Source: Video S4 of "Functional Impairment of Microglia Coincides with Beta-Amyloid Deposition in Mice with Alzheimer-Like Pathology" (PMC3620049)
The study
The authors use two-photon microscopy, in living mice and in acute brain slices, to measure how microglia behave in mice that develop β-amyloid (Aβ) plaques. One test is to make a small laser lesion and film the microglial processes around it.

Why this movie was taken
It is the plaque-bearing case of the slice experiment; a companion movie shows a slice from a Cx3cr1+/gfp mouse without the Alzheimer transgenes. The tissue is an acute 300 µm coronal brain slice from a 10 month old APPPS1-Cx3cr1+/gfp mouse. Microglia express GFP (green). Aβ plaques are stained with Thiazine Red (red; yellow where it overlaps green). The lesion was made with the laser focused at 800 nm, within 80 µm of a plaque; its position is not marked in the frames. Stacks 60 µm deep (3 µm steps) were taken every minute for 60 min; the file has 60 frames, only about 30 of them distinct. The recorded field was 307.2 × 307.2 µm, but the movie may be cropped; no scale bar or clock is shown.

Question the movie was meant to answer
What do microglia and their processes do after a laser lesion in tissue containing Aβ plaques, where, and over what time?

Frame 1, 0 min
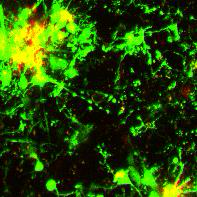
Microglia, the brain's resident immune cells, normally keep their somata in place while fine processes continually extend and retract to sample the tissue. In healthy brain, ATP and ADP leaking from damaged cells act on receptors such as P2Y12 and steer nearby processes to a wound within minutes (PMC5783715), often with swollen tips. The laser lesion tests whether microglia living with Aβ keep that ability, and whether cells already engaged with a plaque respond as well as those farther away.

At the start, microglia are unevenly distributed. GFP-bright somata and thick, stubby processes crowd around and over the largest Thiazine Red-stained plaque, and a smaller cluster borders a second deposit with radiating, fibril-like spikes. This resembles the reactive microglial coat known around plaques. Signal overlap suggests close contact, but in a view combining depths it cannot prove Aβ uptake. Away from the plaques, one cell keeps a bushy arbor, while others are rounded with few processes, perhaps from chronic activation or slicing.

Between the large plaque and the bushy cell lies GFP-poor tissue. Beaded processes and bulb-like tips border it, one strand running out from the plaque cluster. Beside the outer part of that strand, at the edge of the GFP-poor patch, a faint loop in the Thiazine Red channel encloses almost no GFP. It may be the lesion: laser damage often leaves an autofluorescent spot 10-20 µm wide (PMC4424843, PMC6513965), and the loop would be near 18 µm across if the full field is shown. A stained vessel or cell outline could look similar. The bordering processes could be early responders, but one frame shows no direction of movement.

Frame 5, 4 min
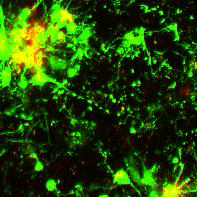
Microglia begin remodelling their fine processes within four minutes while their somata stay put, the speed expected of actin-driven process extension rather than cell migration. Around the GFP-poor patch, plaque-side processes become more frayed, and small GFP-positive tips appear inside its margin. From the opposite side, the bushy cell's lateral branch thins and breaks into separate pieces, while lobed endings persist on the side facing the patch. Its long descending process also thins, and its lower end bends toward the patch and the faint loop beyond it. GFP signal dims slightly across the whole field, so some of the thinning may not be retraction. Leaked ATP is a plausible cue, but no process has yet reached the loop, where GFP is unchanged, and the patch is still mostly empty. Plaque-associated cells seem to take part.

The beaded strand from the plaque cluster barely moves, so it looks more like a standing process that happens to pass the loop than an early responder. Farther from the plaque, a smooth, sheet-like profile breaks into bulbous pieces, probably by process remodelling, although a small change in depth could contribute.

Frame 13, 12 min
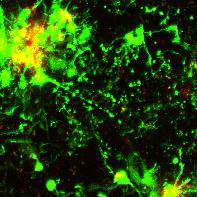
Microglia on both sides now push processes into the GFP-poor patch, so the response passes from rearrangement at its border to invasion. At 7 min the centre is still nearly empty, but a rounded plaque-side cell has already put out a blunt lobe toward it. By 12 min that lobe has become a cluster of branched, knobby tips, a neighbouring process has thinned into a curved arm, and small, faint endings are scattered through much of the patch, whose mean GFP has roughly tripled since the start. The bushy cell's compact lower arbor loosens into separate bulbs spreading toward the same space, while its long descending process fades, perhaps retracting as membrane and actin are redirected.

The tissue inside the faint dye-channel loop, farther along, is still almost free of GFP. The patch may therefore be ground that processes are crossing and not the lesion itself. Somata and plaques stay in place, as expected of P2Y12-type chemotaxis by processes, although the receptor is not tested here. Plaque-engaged cells can evidently still move their processes. Farther away, a cell near the second plaque extends its process modestly in this direction, possibly a long-range response or ordinary surveillance.

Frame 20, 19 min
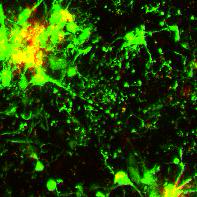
Microglia now concentrate fine process tips at one site instead of filling the whole patch, the pattern expected when processes follow a local damage signal. A loose scatter of tips beside the outer part of the beaded strand changes little until 15-16 min, then condenses into a dense, finely branched tuft by 17-19 min. The tuft lies against the faint dye-channel loop, on the side away from the plaque, and the loop's interior is only beginning to gain GFP. The patch nearer the large plaque, which was fullest at about 14 min, starts to lose endings again. Tips are therefore probably passing through the patch toward the loop, which strengthens the case that the loop marks the lesion.

The rounded plaque-side cell's knobby cluster gives way to a thin arm pointing toward the tuft, while the curved arm above it broadens into a blunt lobe. The bushy cell's large bulbs become smaller, scattered endings, leaving short spikes by its soma, probably as membrane is redistributed. Somata and plaques hold position.

The process from the cell near the second plaque shortens, weakening my suggestion of a long-range response, though loss from focus could contribute.

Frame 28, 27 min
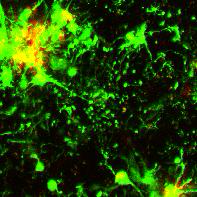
Microglia now drive their processes into the site they had been surrounding. GFP inside the faint loop, low until 19 min, rises nearly threefold by 27 min, with the steepest gain at about 25 min, while the zone just outside it loses signal. The zone of densest tips has moved inward since 14 min, by roughly 30 µm at near 3 µm/min if the full field is shown, which is the behaviour expected when many processes follow one attractant source. Between 22 and 26 min the finely branched tuft thickens into a band that arches over the loop and reaches back toward the beaded strand. Tips on its far side from the patch become rounder and more distinct. Swollen endings like these are typical of processes drawn to damage, where they may go on to wall it off or engulf debris, though neither is shown here. The band gives the response a focal point, but no closed ring.

Supply from nearby cells is changing. The rounded plaque-side cell's thin arm shortens by 22 min and is gone by 26, leaving a smooth soma, so its contribution was probably transient. The neighbouring plaque-side lobe thickens and branches. The bushy cell loses its fine cluster of endings, while its short spikes merge into a blunt, plaque-facing foot, suggesting local membrane redistribution. Somata stay put, and the patch nearer the plaque keeps losing endings.

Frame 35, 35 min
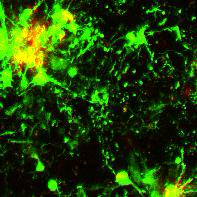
Microglia now pull their processes in around a single small core, the encircling arrangement known from laser lesions in healthy brain. The band at the outer end of the beaded strand shortens into a compact clump by 29 min, shows a small gap by 33 min and forms a nearly closed ring around a small GFP-poor gap by 35 min. Accumulation at the site levels off at about 33 min, at some two and a half times its starting GFP, so the later change is mostly rearrangement of processes that have already arrived. The clump covers the faint dye-channel loop, and the gap is smaller than that loop, so processes already overlie much of the probable lesion. Such a ring may shield damaged tissue, but neither containment nor engulfment is shown.

Tips on the far side gather into a narrower, brighter group below the ring as those flanking it thin out. Between the bushy cell and the ring, rounded endings stretch into slender segments by 29 min, roughly aligned with the ring, while the cell's plaque-facing foot shrinks, suggesting renewed extension. The plaque-side lobe keeps remodelling without reaching the ring. Somata hold position, so processes alone build it.

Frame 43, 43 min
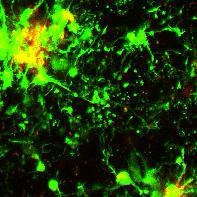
Microglia do not hold the ring closed: its processes keep turning over, so the enclosure at 35 min was a passing arrangement and not the end of a steady tightening. The rim is still closed at 38 min, then opens at its patch-facing side by 40 min, and by 43 min the ring has become two thick lobes joined at their base with a clear cleft between them. The total GFP at the site does not fall, so local attraction or adhesion probably persists while individual tips extend and retract. This weakens the idea of a lasting barrier.

A plaque-associated cell's beaded strand, smooth and nearly continuous in its outer half since about 29 min, runs to the base of the lobes, so this cell may be one supplier. Short, curled endings appear above the lobes by 43 min, encroaching on the GFP-poor patch. The rounded plaque-side cell briefly bulges at about 40 min, but on the side away from the lobes. The plaque-side lobe thins, then reforms as a curved arm, while the bushy cell's lower edge becomes frilled. Somata and plaques stay in place, consistent with continuing process remodelling without cell migration.

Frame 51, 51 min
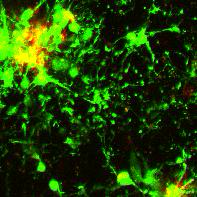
Microglia still hold process material at the probable lesion nearly an hour into the recording, so local attraction or adhesion probably persists as the tips turn over. The two lobes remain joined at their base, with a narrow cleft between them that changes little from 43 to 51 min, while the amount of GFP at the site is steady. The response looks like a maintained cluster more than a stable wall; whether the core has been partly filled or engulfed cannot be told.

Nearby processes keep entering the GFP-poor patch. Beside the rounded plaque-side cell, curled endings give way to a blunt bulb, and a thin process that crosses the patch toward the cluster, already faint at 43 min, becomes clearer by 50 min. The plaque-side curved arm shortens into thicker pieces, then frays into several fine branches. The bushy cell's frilled lower edge sends out slender, arching processes, probably actin-driven extension, though their origin suggests renewed probing more than confirmed recruitment. Away from the lesion, a cell beside the second plaque begins to show a thin side process. Somata and plaques hold position.

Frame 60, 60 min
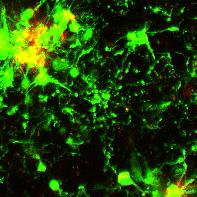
Microglia end the hour still holding processes at the probable lesion, and the cluster now also spreads toward the plaque side. Its two lobes are still separated by a clear cleft at 53 min, when the one nearer the plaque is drawn out into a peak. From 56 min rounded endings bridge the cleft and the gap shrinks, without a clean ring forming again. Beside the rounded plaque-side cell, the blunt bulb breaks into fine tips that by 59-60 min form a lacy chain joining the cluster, and GFP there rises by about a quarter. This suggests continued recruitment or local branching, although no attachment to that cell's soma is visible. The thin process that crossed the patch is gone by 56 min, so that probe lasted little more than ten minutes.

Farther back, the frayed plaque-side branches consolidate into one smooth arm, probably by merging or retracting. Beside the second plaque, the thin side process becomes brighter and longer, passing a round bead but not heading for the lesion, which fits ordinary surveillance.

Somata and plaques have held position throughout. Plaque-associated microglia thus appear able to send processes locally, but one plaque-bearing slice cannot show whether their response is normal or impaired.

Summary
Microglia survey tissue with motile processes while their somata stay in place; in healthy brain, ATP/ADP from damaged cells guides these processes through P2Y12, which was not tested here. In this slice, reactive microglia coat the large plaque, and a bushier cell lies across a GFP-poor patch. A faint dye-channel loop, beside a plaque-associated cell's beaded strand at the edge of the patch, probably marks the lesion. By 4 min, fine processes around the patch were remodelling, and by 12 min endings were crossing it. They condensed into a tuft against the loop by 17-19 min and moved into it at 22-27 min. Accumulation levelled off at about 33 min, some two and a half times the starting GFP. The processes formed a nearly closed ring around a small gap at 33-38 min, opened into two lobes by 40 min, and partly bridged the gap again from 56 min, while spreading toward the plaque-side cells. Meanwhile the bushy cell's arbor became sparser. Somata and plaques showed no independent migration. Local attraction with continual tip turnover probably explains the persistent but changing cluster.

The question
The movie answers in good part. Microglial processes, not somata, accumulate at one site near the large plaque: remodelling begins by 4 min, the inward movement is clear at 12-19 min, the site is half filled by about 26 min, and the cluster persists to 60 min. Plaque-side cells appear to take part, although few processes can be traced to their somata; the strand reaching the cluster is the best evidence. The lesion's position is inferred from the loop and from convergence on it. The site lies at the centre of the recorded field, as the convergence does in the companion slice without plaques. There, processes reached half their final density at a similar time, but the rise was larger, from about 30 to over 200 display units against 50 to 130 here, and drew on tissue farther from the lesion. That fits a weaker response near plaques, but it is one pair of slices with unmatched display scaling and cell density, so measurements across several slices are needed. Without a pre-lesion baseline, ordinary surveillance or slice injury may also contribute.

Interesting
1. Near-encirclement did not last: the ring, closed at 33-38 min, had opened by 40 min and was only partly bridged again from 56 min, although the GFP at the site hardly changed. Attraction may outlast stable contacts between tips. In the companion slice the core filled in and stayed filled. I am fairly confident of the opening, but not its cause. Marking the lesion, labelling debris and blocking P2Y12 after ring formation would help.

2. Neighbouring plaque-side cells behaved differently. One lost its visible processes by 26 min and stayed mostly rounded, while another kept remodelling its arm. This could reflect different activation states, with moderate confidence because combined depths can confuse ownership. P2Y12 itself varies among plaque-associated microglia in APP mouse models (PMC7901060). Sparse labelling, followed by P2Y12 and CD68 staining of the same cells, would test it.

3. A cell near the second plaque kept overlapping Thiazine Red signal at its soma throughout, while its process lengthened by 12 min, shortened by 22 and never clearly reached the lesion. It might carry Aβ and respond less, but distance, autofluorescence or overlying plaque could explain this; confidence is low. Single-plane imaging with Aβ and lysosome labels, an unstained control and lesions at matched distances would separate these.

